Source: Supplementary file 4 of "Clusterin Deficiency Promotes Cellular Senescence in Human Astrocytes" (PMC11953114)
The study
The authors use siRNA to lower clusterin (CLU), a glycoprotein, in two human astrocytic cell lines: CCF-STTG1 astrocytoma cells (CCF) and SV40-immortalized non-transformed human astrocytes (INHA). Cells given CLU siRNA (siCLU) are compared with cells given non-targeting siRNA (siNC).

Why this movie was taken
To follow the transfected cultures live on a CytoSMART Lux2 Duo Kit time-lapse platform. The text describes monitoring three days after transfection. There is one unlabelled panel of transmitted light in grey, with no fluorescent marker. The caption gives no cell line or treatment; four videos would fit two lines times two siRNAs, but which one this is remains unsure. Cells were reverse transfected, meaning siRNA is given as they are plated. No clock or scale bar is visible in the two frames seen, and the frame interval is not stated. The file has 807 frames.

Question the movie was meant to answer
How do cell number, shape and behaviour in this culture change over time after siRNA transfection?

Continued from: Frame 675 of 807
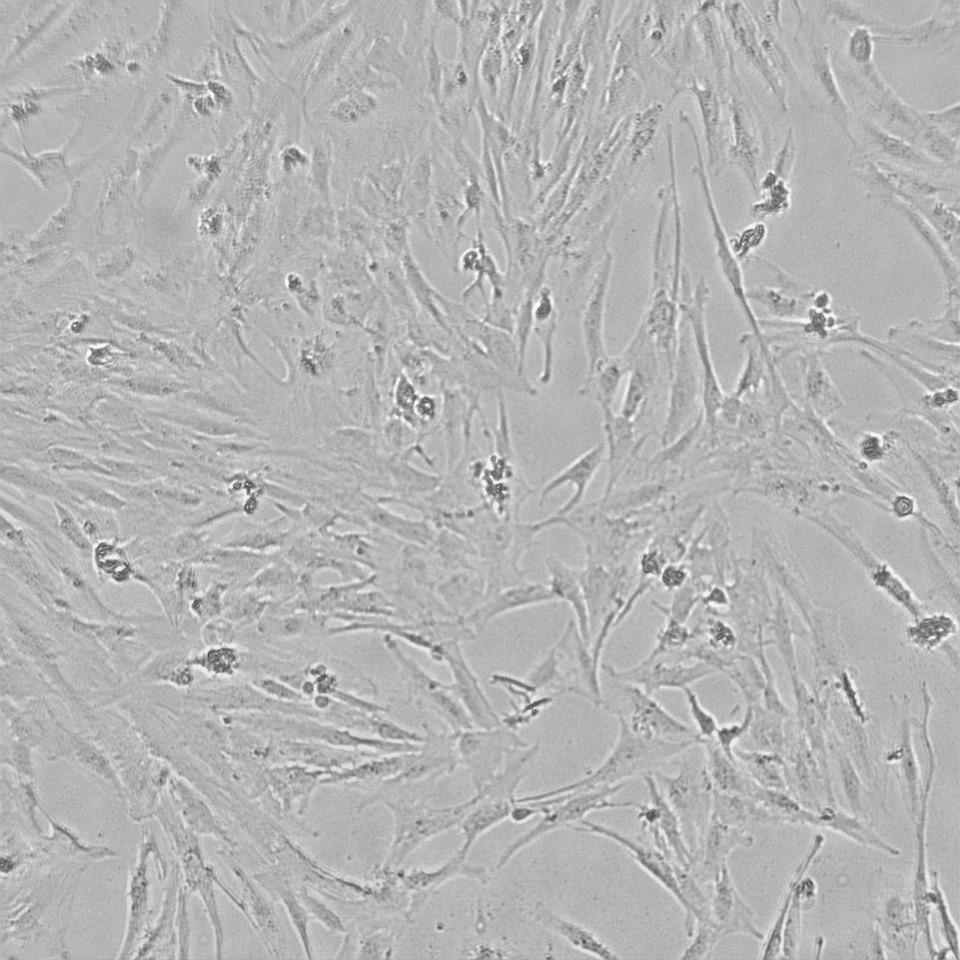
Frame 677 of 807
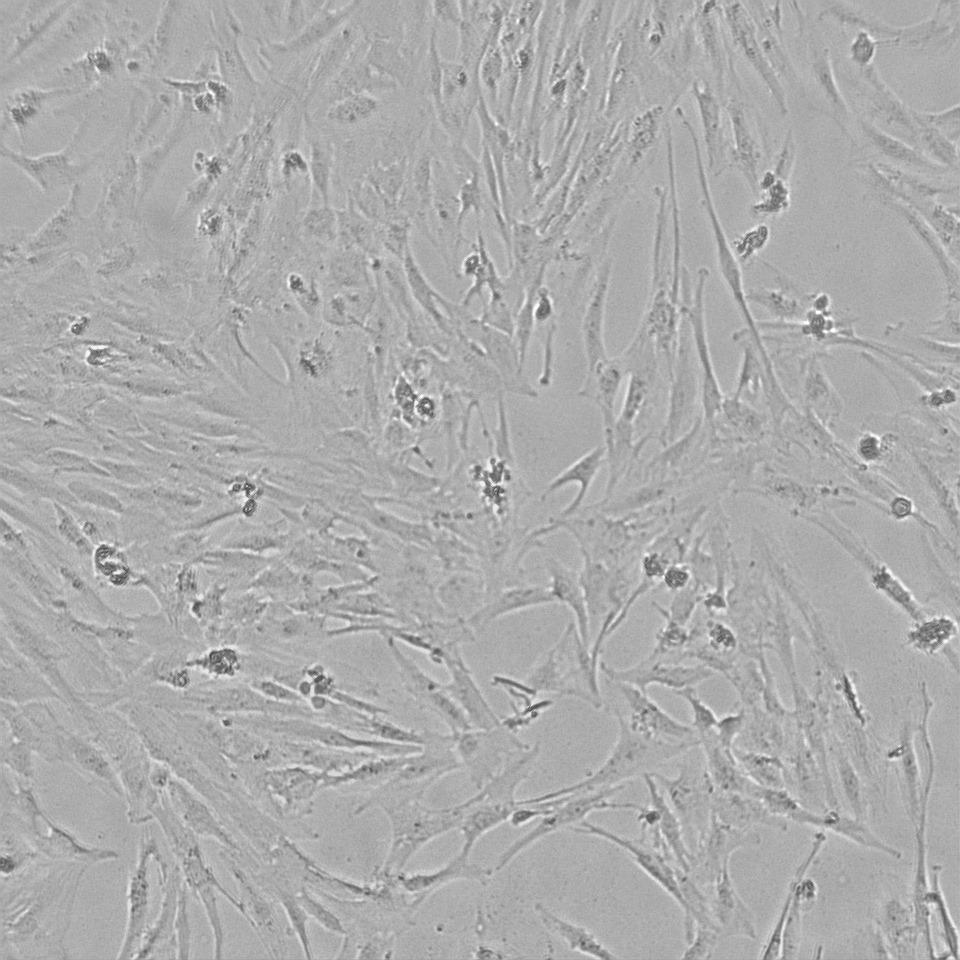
Most of the sheet holds its arrangement over this short step, while a few cells remodel their adhesions. In the lower right sheet, the two dark, angular bodies flanking the small openings are the daughters of the cell that has just split there, still touching at a narrow point. They now begin to stretch along the rim of the opening, probably as Rac-driven protrusion takes over from cortical tension. They also look paler, but this frame is dimmer and lower in contrast as a whole, so flattening cannot be judged from that.

Beside the open gap, the forked cell's lower arm looks shorter and its link to the arched sheet below less distinct; an adhesion may have let go, though the weaker contrast could hide a thin end. Near the upper right corner, a cell that was angular and spread two steps ago is a narrow oval between thin processes, so it is probably rounding up.

The beaded cluster, the granular bodies and the right-hand rod persist, which fits stable remains rather than fresh deaths. The round cell strung on its thread is still unresolved, as is the siRNA.

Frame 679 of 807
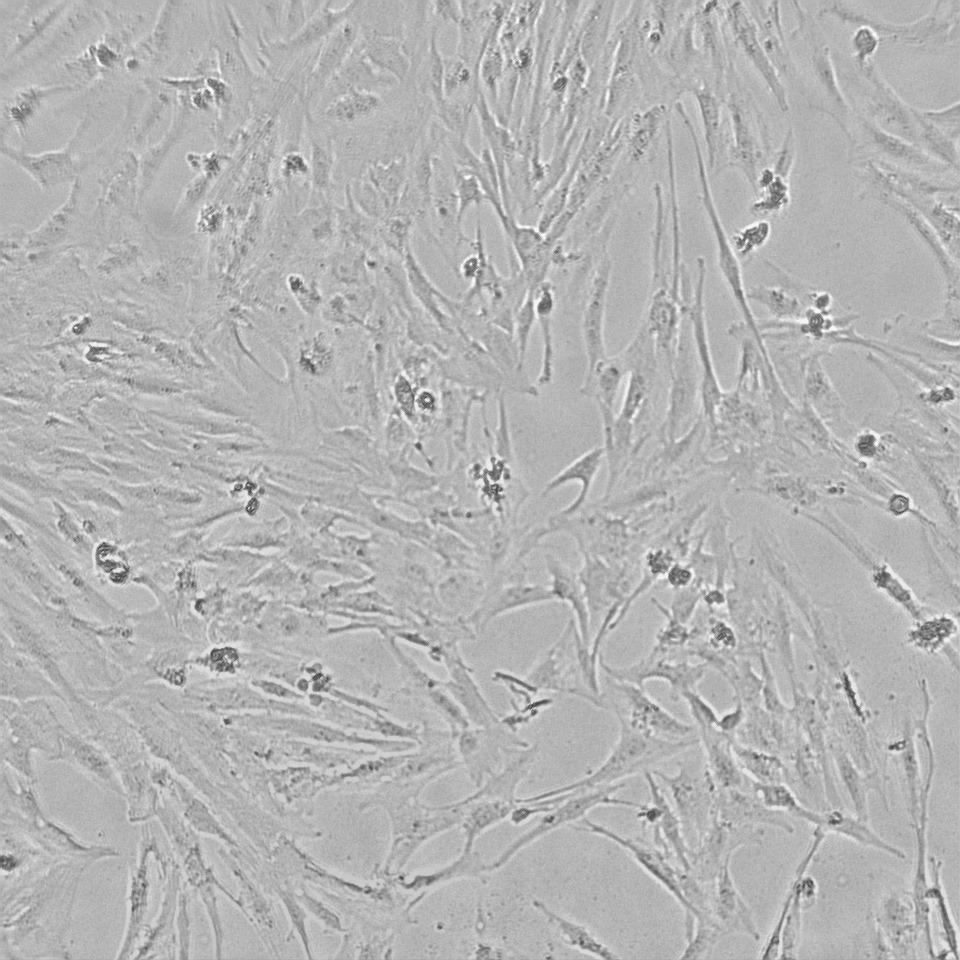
Local contraction is reshaping a few cells while most of the sheet holds. Near the upper right corner, the oval cell from my last note draws in its side processes and becomes a smooth, bright-edged sphere, still at the tip of a cell process. Cortical actomyosin tension has probably risen as its adhesions let go, either for mitosis or in detachment, and no plate or furrow decides between them.

In the lower right sheet, the two daughters form a smooth V around their narrow contact. The left one lengthens into a strip along the rim of the opening, while the right one loses its upward point and rounds its outer edge. Probably the daughters respread at different rates while neighbours tug on their shared junction. Just below them, a cell in the strand has swollen since the last frame, perhaps starting to round.

Above the central patch, a cell becomes a compact, sharply outlined body between long forked processes, while the jagged branches beside it thin out. It too may be rounding for mitosis, or tension has simply shifted between linked cells. The beaded cluster and threaded round cell persist, and the siRNA remains unidentified.

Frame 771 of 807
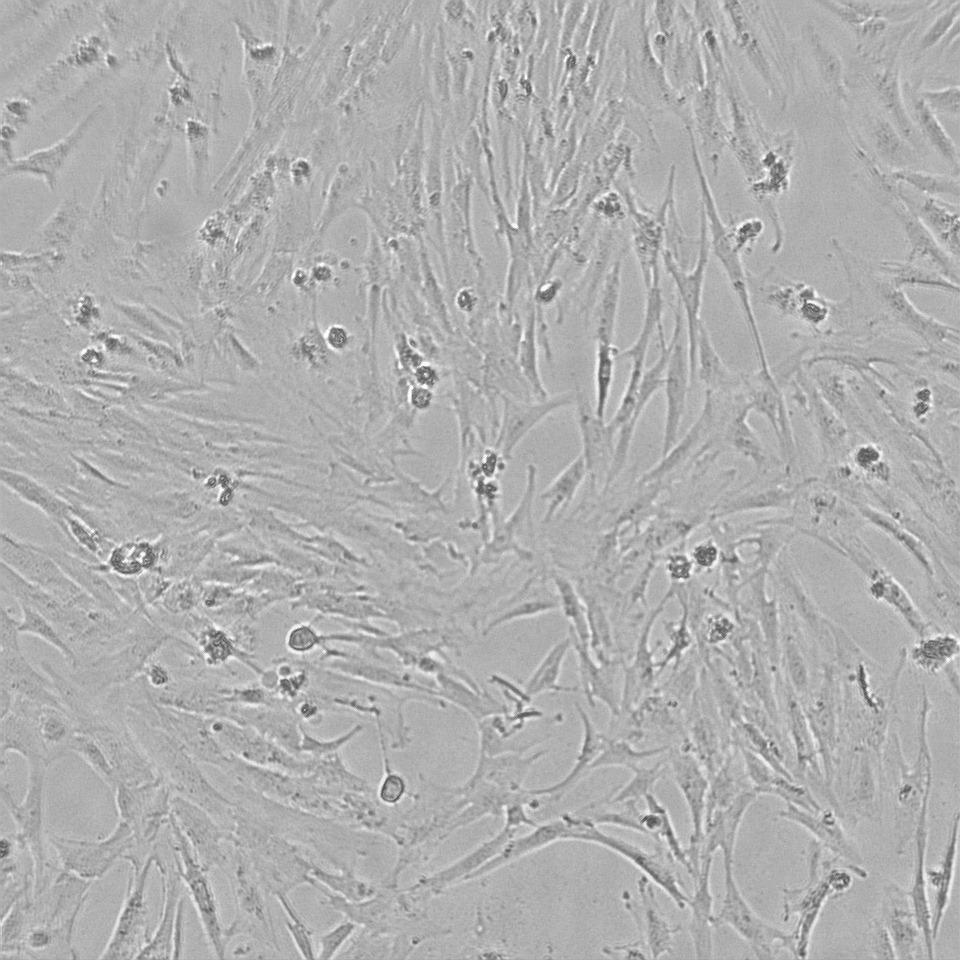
The culture is still dividing late in the movie, and one mitosis yields three cells. Beside the lower gap, a spread cell snaps into a sphere on a long thread by frame 683, stays round to 695, and is three bodies at 699 to 703; all three send out processes by 709 and lie spread around one point by 719. This is probably a tripolar division: extra centrosomes, common in cancer cells, can build multipolar spindles and leave aneuploid daughters (PMC1654144).

The cells I left unresolved were mitotic. The round cell strung on its thread splits at 683 and is a spindle by 694 on the same track. The sphere near the upper right corner splits at 683 too and is ragged and angular by 689, so it did not detach. The compact cell above the central patch is round by 681, a pair at 693 and respread by 710. The swollen cell in the lower right strand rounds at 681 and is two bodies by 695.

Two more cells are round at 771, one tethered by a thin process and probably in mitosis. Contacts also open and reseal: one hole in the right-hand sheet opens around 719, is largest near 743 and is closed by 761, probably as contraction gives way to lamellipodial spreading, while other openings persist. The beaded cluster, coiled jagged mass and rod persist, supporting lasting remains. The siRNA remains unidentified.

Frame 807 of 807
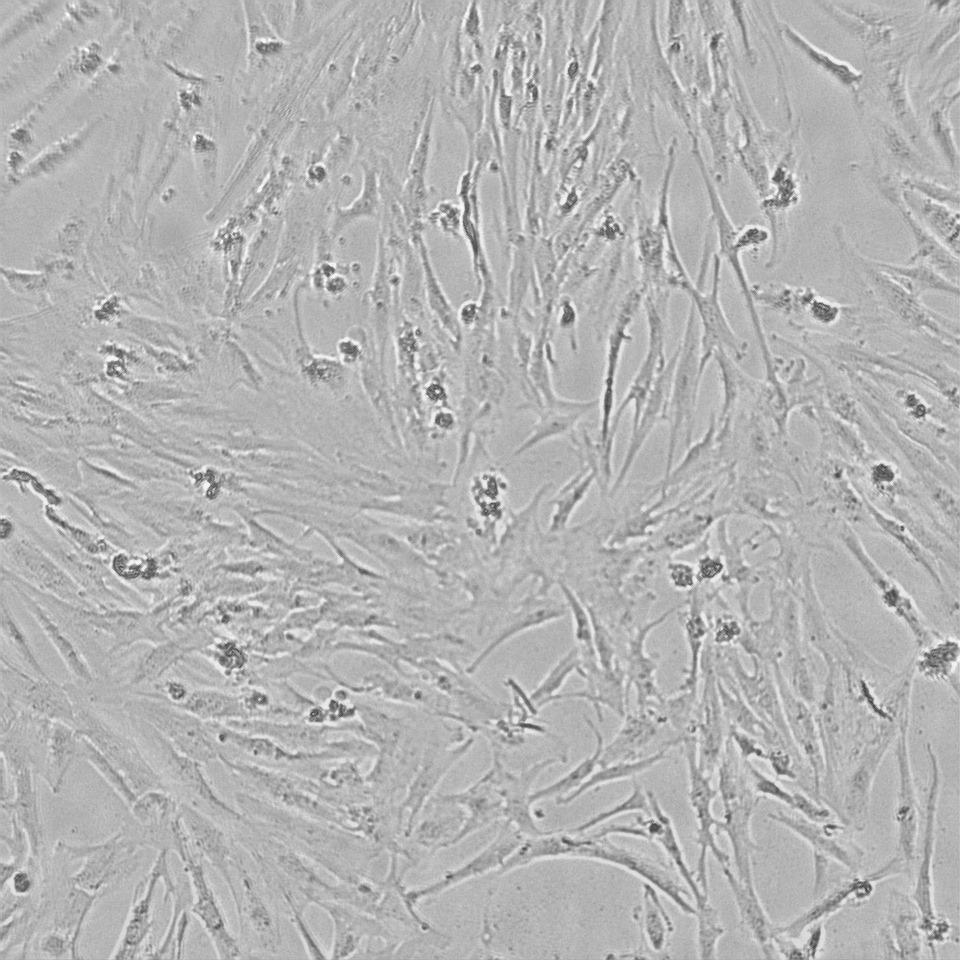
The culture is still dividing at the end, and both round cells from my last note were mitotic. The one in the lower-left sheet is two ragged bodies by frame 777 and two angular, branched cells by 783 to 789, then merges into the sheet by 807. The cell on a thin thread is lobed at 773, two bodies in line at 777 and elongated by 785, and the opening around it has largely closed by 807, probably by daughters' lamellipodia. In the parallel track, a cell round at 777 is a pair at 779 and lobed at 783, then two separate bodies at 789 and spindles by 795, probably a third division.

Another round cell, left of the central patch, turns knobbly by 777, never spreads, and carries a pale blister from about 789, so it is probably dead. Dark, sharply creased strands appear at the left edge and upper centre by 807, while an upper-right cell narrows to a rod by 801, probably from adhesion failure under contractile tension.

Overall, the cells attached, multiplied and aligned despite some losses; without knowing which culture is the control, a clusterin effect cannot be judged.

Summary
Astrocytic cells start as about 85 separate, rounded, newly plated cells (frame 1). Lamellae appear by frame 9, and many cells are flat or short spindles by 29, probably as integrin adhesions form and Rac-driven protrusion spreads them. The recording then breaks (the field is replaced at 31 and again at 33); afterwards most cells are long and bipolar. They migrate, make and break end-to-end strands (broken by 171 to 188), and align into bands, probably by contact guidance and mutual traction. Divisions recur to the end: cells round, pair and respread, as at 293 to 309, 459 to 469 and 777 to 795. Growth fills much of the surface by 807, but gaps persist; one hole opens around 719 and is closed by 761. Several losses look like failed mitoses: a round cell keeps an unsplit bar, then collapses (117 to 139, 381 to 427, 581 to 609, and abruptly at 573 to 583). Dark remains accumulate because many persist, and some move with living cells.

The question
The movie answers this partly. It clearly shows shape and behaviour: round cells spread, polarize, migrate, align and divide. Cell number rises by eye between 33 and 807, and repeated divisions support real growth, but late cells overlap too much to count and migration adds to them. The early change from round to long cells cannot be timed, because an unknown interval is missing at 29 to 33; rates cannot be given without a frame interval. Ragged lobes alone do not show death, since some lobed cells respread (357 to 371, 381 to 404), and the sharp rise in contrast at 655 to 667 exaggerates late crowding. One companion movie starts with a similar cell count and breaks at the same point, yet stays more open, with many dark clumps. That may be the paired siRNA culture, but neither is labelled and each is a single field, so no effect of clusterin loss can be assigned.

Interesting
1. One cell divides into three (683 to 719), and all three daughters spread. Extra centrosomes making a tripolar spindle are likely (PMC1654144); failed cytokinesis one cycle earlier could supply them. I am fairly sure of three bodies, not of the cause. Test: image labelled centrin, tubulin and DNA, and follow the daughters' survival in siNC and siCLU.

2. Several cells stay round with a bar for about 30 to 40 frames or more before collapsing, while others split within about 10. A stalled metaphase that drains Mcl-1 would fit (PMC6120658), and one slow cell apparently escaped and spread (347 to 404). I am moderately sure, because the bar is unlabelled. Test: measure mitotic length and fate with H2B and caspase reporters in both siRNA groups, with Mcl-1 restored in some cells.

3. Several cells divide while keeping long processes (427 to 429, 459 to 469, 777 to 785). The processes may anchor mitotic cells and guide daughters back along old tracks. I am fairly sure of the behaviour, not of its role. Test: image labelled tubulin and active integrin, cutting processes by laser before anaphase.

